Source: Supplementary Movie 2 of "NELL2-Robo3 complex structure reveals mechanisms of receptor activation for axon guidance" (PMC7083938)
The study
The authors study how NELL2, a secreted axon guidance protein, and Robo3, a Robo family receptor, work in axon guidance. They combine protein structures and binding measurements with tests on cultured mouse spinal cord neurons, placed in Dunn chambers that set up a gradient of the protein.

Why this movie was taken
It is the mutant counterpart of a movie of a wild-type neuron under the same conditions. It shows one commissural neuron from the dorsal spinal cord of an E11.5 Robo3-/- mouse embryo (no functional Robo3), grown on a coated coverslip. The NELL2 gradient has a peak concentration of 50 ng/ml and runs from high at the top of the frame to low at the bottom. Single panel, DIC (transmitted light), with no fluorescent marker. Images were taken every 2 min for 2 h at 37 °C (61 frames). No clock or scale bar is visible in the frames seen.

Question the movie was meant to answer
How does the axon of a neuron lacking Robo3 grow over 2 h in a NELL2 gradient, and does its direction change relative to the gradient?

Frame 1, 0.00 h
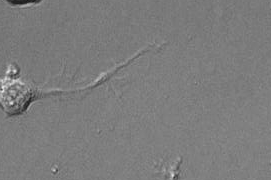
A commissural neuron from the dorsal spinal cord has polarised in culture, sending a single axon from its rounded cell body. In the embryo, such axons grow ventrally to the floor plate and cross the midline. From other work, NELL2 made in the motor column repels them before crossing, helping to keep them out of that territory, and Robo3 is the receptor for this signal. At the axon tip, the growth cone samples its surroundings with actin-rich filopodia and lamellipodia. A repellent normally weakens actin protrusion and adhesion on the side facing the higher concentration, so the axon steers away while microtubules extend behind the surviving protrusions. This neuron lacks functional Robo3, so the experiment asks whether its axon still responds to NELL2.

At the start, the axon leaves the soma roughly across the gradient, then bends and points obliquely toward higher NELL2, a heading that a repellent response should correct. Its growth cone is slender, with a few fine, spread processes rather than a collapsed, blunt end. Thin filopodia-like protrusions also line the shaft on both sides, and a thickening midway probably holds cytoplasm or organelles. One frame cannot show whether the bend reflects NELL2 or earlier, undirected growth; this heading is the baseline.

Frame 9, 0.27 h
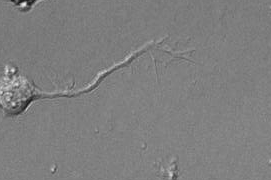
A zone of shaft filopodia has travelled along the axon to its tip, where the growth cone is now exploring more than advancing. By 0.10 h the side filopodia were densest along the half of the axon nearer the soma. From 0.13 h they sat on the distal shaft, where one process looped out and was gone within minutes, and a slender leading extension then gave way to the present fan. The shaft became stouter distally over the same minutes, so the midway thickening now runs into a smooth, thick distal shaft. This looks like an actin wave, a growth-cone-like zone of protrusion that in cultured hippocampal neurons moves from the neurite base to the tip and enlarges the growth cone (PMC5741660), widening the shaft as it passes (PMC4805541). Actin itself is unlabelled here, so that identity is a guess. A few filopodia stayed behind near the soma.

The thick shaft ends close to where it did and keeps its heading toward higher NELL2. One short process still points up-gradient, while longer ones reach across the gradient and one filopodium points down it. That spread could precede a turn, but the shaft has not followed, so it is not yet evidence of repulsion.

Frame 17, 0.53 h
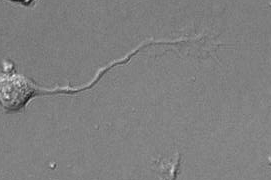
The axon has moved from exploring to advancing. It has built a new shaft segment, slightly longer than the cell body is wide, into the area the processes reaching across the gradient had occupied. The short up-gradient process at the old tip did not become the shaft. Microtubules probably entered the cross-gradient route, and the membrane then narrowed around them. The stout distal shaft has thinned as the tip advanced, so its cytoplasm was probably drawn forward into the new segment.

This choice bends the axon away from its oblique climb, and the newest segment runs mostly across the gradient. That alone could look like mild repulsion, but the growth cone kept sending long processes toward higher NELL2 during the advance, and its tip again tilts slightly that way. It has neither collapsed nor turned down-gradient, although fine processes also spread on that side. Undirected selection among competing branches explains this at least as well as a residual NELL2 response. Near the soma, small shaft protrusions still come and go without forming a branch.

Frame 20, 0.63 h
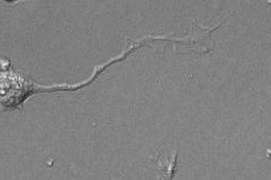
The growth cone has paused its advance and is spreading into two competing fronts, so the choice of direction is open again. Allowing for a small drift of the whole field, the thick shaft ends about where it did. Beyond it, one process has shot obliquely toward higher NELL2, its longest reach appearing only in the last two minutes, while a shorter, blunter lobe sits on the down-gradient side. Probably new actin-based protrusions are competing, with microtubules not yet committed to either.

The longer front heads up-gradient, with no collapse or loss of protrusion on that side. This is what weak or absent repulsion would look like without Robo3, but one brief extension cannot establish it, since earlier processes were often withdrawn.

Near the soma, the shaft protrusions merged into a short ruffle and then flattened, while fine processes appeared along the soma's down-gradient edge and near the shaft's distal bend. Membrane protrusion is therefore not confined to the growth cone.

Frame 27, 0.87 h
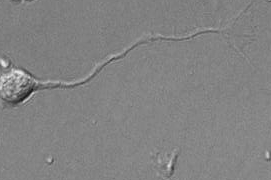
The axon has resolved the competition by advancing between the two fronts, nearer the up-gradient one, adding a shaft segment almost as long as the cell body is wide. The advance came in a burst. Until about 0.73 h the shaft end held its place while the blunt down-gradient lobe broke up into fine processes. Over the next six minutes or so, a thin shaft filled in behind the tip. Probably microtubules and cytoplasm invaded the actin-rich area, and membrane not supported by them was withdrawn.

The new segment tilts modestly toward higher NELL2, even after allowing for field drift, and levels off at its end. The mutant axon is therefore still advancing without repulsive turning, though one neuron cannot separate lost sensitivity from chance.

The growth cone has now splayed into long, straight filopodia, one up-gradient, one down-gradient and shorter ones between. Protrusion is not suppressed on the high-NELL2 side, and the next direction remains open.

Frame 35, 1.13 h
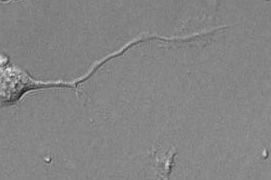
The axon first committed to its up-gradient process, then lost that growth within minutes. By 0.97 h a shaft had filled in along the process, and by 1.03 h it was stout, curving steeply toward higher NELL2 and out of view. Probably microtubules and cytoplasm had invaded this route, so the mutant axon did make a clear turn toward the supposed repellent.

By 1.07 h the curved segment, at least about a cell body's width long, had collapsed to a thin thread at the tip, and by 1.10 h that was gone. The axon now ends in a tapered tip only slightly beyond the 0.87 h shaft end.

As the tip pulled back, a zone of filopodia moved forward to meet it. It began at the distal bend at 0.97 h, ran along both sides of the distal shaft by 1.03–1.07 h, and now flanks the tapering end, covering roughly two cell-body widths in ten minutes. In hippocampal neurites, actin waves travel this way and the growth cone retracts toward the incoming wave, a pull lost when myosin II is inhibited (PMC5741660). A wave with actomyosin tension is therefore a good guess here, needing no NELL2. The growth cone was out of view, so contact or Robo3-independent repulsion remain possible. The surviving tip has not turned down-gradient.

As the withdrawal became visible at 1.07 h, a separate filopodium appeared at the bend near the soma, pointing down-gradient. The shaft is kinked at its base, suggesting that an attached protrusion is pulling there; it may yet withdraw.

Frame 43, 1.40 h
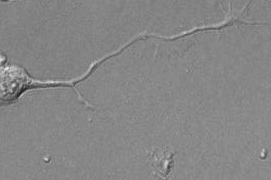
The axon has rebuilt its growth cone after the retraction and has pushed out a side process near the soma. The shaft first went on shortening: by 1.17 h its stout part ended over half a cell body's width behind the 0.87 h shaft end, leaving a thin tail ahead. The forward-moving filopodia reached this new end at the same time, and by 1.23 h they had become a fan of fine processes, as expected if an arriving actin wave resupplies a growth cone. The stout shaft then pushed forward, clearly by 1.30 h, and now ends only slightly beyond the old tip. Regrowth again tilts modestly toward higher NELL2, and several filopodia point up-gradient while one long process reaches across. The withdrawal therefore left no lasting avoidance, which weakens repulsion as its cause.

At the bend, protrusions first came and went. By 1.30 h they had spread into two diverging arms on a short stalk. The stalk then thickened and the soma-side arm was lost, leaving a process nearly as long as the cell body is wide, with a small swelling along it. Microtubules may have entered the stalk, but whether it will last is open. It points down-gradient, but arises far behind the still-climbing tip, so local protrusion, perhaps favoured by the retraction during which it first appeared, explains it as well as NELL2 steering.

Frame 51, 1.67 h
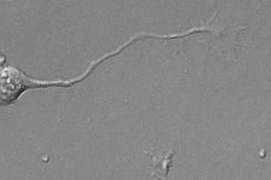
The axon has retracted again and is rebuilding its growth cone further back. The fan at its tip was gone by 1.43 h, leaving a blunt, thickened end slightly farther forward. By 1.50 h the stout shaft had fallen back by at least about two-thirds of a cell body's width from its 1.40 h end, leaving a thin, up-gradient tail that then shortened into a hook. The distal kinks smoothed out, which suggests that the shaft was under tension.

Fine filopodia again advanced along the distal shaft during the withdrawal, mainly on its down-gradient side. They lay not far beyond the distal bend at 1.43 h and near the tip by 1.53 h, and from 1.57 h a broad, thin fan spread there. This repeats the earlier pairing of a forward-moving zone of filopodia with a tip that pulls back and then rebuilds, so an internal actin wave with actomyosin tension is probably the cause. The shaft has not yet followed the fan, which leans across and down the gradient. That could hint at Robo3-independent repulsion, but an up-gradient filopodium persists and the shaft has not turned.

The side process also shrank to a spur by 1.50 h, briefly sent out a thin filopodium, and is now nearly gone. Because this down-gradient process was lost too, general instability fits at least as well as avoidance of NELL2.

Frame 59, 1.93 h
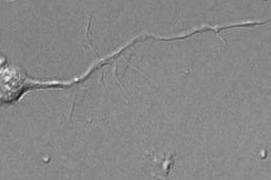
The axon has chosen its route again, and it is not down-gradient. The fan first condensed into a long, thin process leading from the tip toward lower NELL2, longest at 1.73 h, but by 1.80 h this had shortened. After 1.83 h, a different forward protrusion at the forked tip filled in as shaft within about four minutes, adding more than a cell body's width and reaching the edge of view. Probably microtubules and cytoplasm invaded this route, leaving only a filopodium at the old fork. The new segment tilts modestly toward higher NELL2, so the down-gradient hint at 1.67 h did not become a turn, although the growth cone is again unseen.

Two successive zones of filopodia formed along the shaft. The first, around the distal bend at 1.73–1.77 h, was confined to the shaft just behind the tip by 1.87 h, as the new segment filled in. In hippocampal neurites, one study reports growth spurts after such waves arrive (PMC4805541), while another finds no net gain from them (PMC5741660). The second zone started at the bend near the soma at 1.83 h and now occupies the shaft beyond it. It is probably a new wave rather than the first one moving back toward the soma. Most of its processes point down-gradient, but a long one points up-gradient, and none has become a branch.

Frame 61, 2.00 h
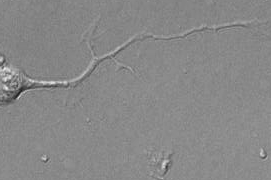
The axon ends the movie shortening slightly at its tip while consolidating a few side protrusions. Its stout shaft, which had left the view, now tapers off just inside it, and fine processes fan out ahead, mostly across the gradient with some leaning down it. The filopodium at the old fork has withdrawn. This small pullback probably reflects lost adhesion and actomyosin tension, as in the earlier retractions, though far milder.

Nearer the soma, several down-gradient filopodia have given way to one forked process, while the up-gradient process now has a distinct stalk and spreading tips. Microtubules may have entered both, but earlier side processes here were lost, so neither is yet a lasting branch.

Over 2 h the axon gained length despite repeated retractions. Its newest shaft runs more nearly across the gradient than its initial oblique heading, yet still tilts up-gradient, with no sustained turn away. That fits lost NELL2 repulsion without Robo3, but one neuron cannot exclude a weak response; the wild-type comparison is needed.

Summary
A commissural axon steers as actin-based protrusions at its growth cone compete. Microtubules and cytoplasm (not visible in DIC) probably then invade one route, and unsupported membrane withdraws. From other work, NELL2 acting through Robo3 should bias this choice away from high NELL2; this neuron lacks Robo3.

The axon began by climbing obliquely toward higher NELL2 (0.00 h). By 0.53 h it had added a segment running mostly across the gradient, and by 0.87 h another, tilted modestly up-gradient. It turned steeply up-gradient at 0.97–1.03 h, lost that growth by 1.07–1.10 h, went on shortening to about 1.17 h, rebuilt its growth cone by 1.23 h and advanced again, clearly by 1.30 h. It retracted again by 1.50 h, then advanced rapidly after 1.83 h. By 2.00 h it had gained roughly three cell-body widths beyond its starting tip, despite slight final shortening. Zones of filopodia repeatedly moved along the shaft toward the tip, and two side processes remained near the soma at the end.

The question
Without Robo3, this axon grew in bursts separated by retractions and made no sustained turn down the gradient. Its direction did change: the oblique climb at 0.00 h (about 30° up-gradient) became a nearly cross-gradient course by 0.53 h, and the newest shaft at 2.00 h was still tilted slightly up-gradient (about 8°). That early bend away from its original heading could reflect weak repulsion or undirected selection of a route. The up-gradient turn at 0.97–1.03 h and regrowth after retraction argue against strong repulsion, although the growth cone was sometimes out of view. In the paper's wild-type movie the axon starts roughly across the gradient, bends clearly down it and stays there, although its growth cone keeps sending processes up-gradient that do not become shaft. The contrast fits a need for Robo3, but with one neuron each, different starting headings and no NELL2-free control, these movies cannot prove it.

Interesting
First, zones of filopodia travelled from the shaft to the tip, clearest at 0.97–1.17 h and again at 0.10–0.27, 1.43–1.57 and 1.73–1.87 h, and another started near the soma at 1.83 h. They resemble the actin waves of hippocampal neurites (PMC5741660, PMC4805541). The movement is seen; that it is an actin wave is a guess. Imaging labelled actin in Robo3-/- and wild-type neurons, with and without NELL2, would test it.

Second, both large retractions (1.07–1.17 h and 1.43–1.50 h) coincided with such a zone approaching the tip, and a new fan formed where they met. In hippocampal neurites the tip retracts toward an arriving wave, and blocking myosin II abolishes this (PMC5741660). These retractions may therefore be internal rather than a response to NELL2. Two events are suggestive only; blebbistatin should remove the pullback if this is right.

Third, the distal bend formed by 0.53 h stayed nearly fixed relative to the coverslip through the later retractions, while the shaft beyond it changed. Local adhesion may anchor older shaft, so past turns persist. I am moderately sure of the anchoring, less of its cause; adhesion imaging or varied coatings could test it.

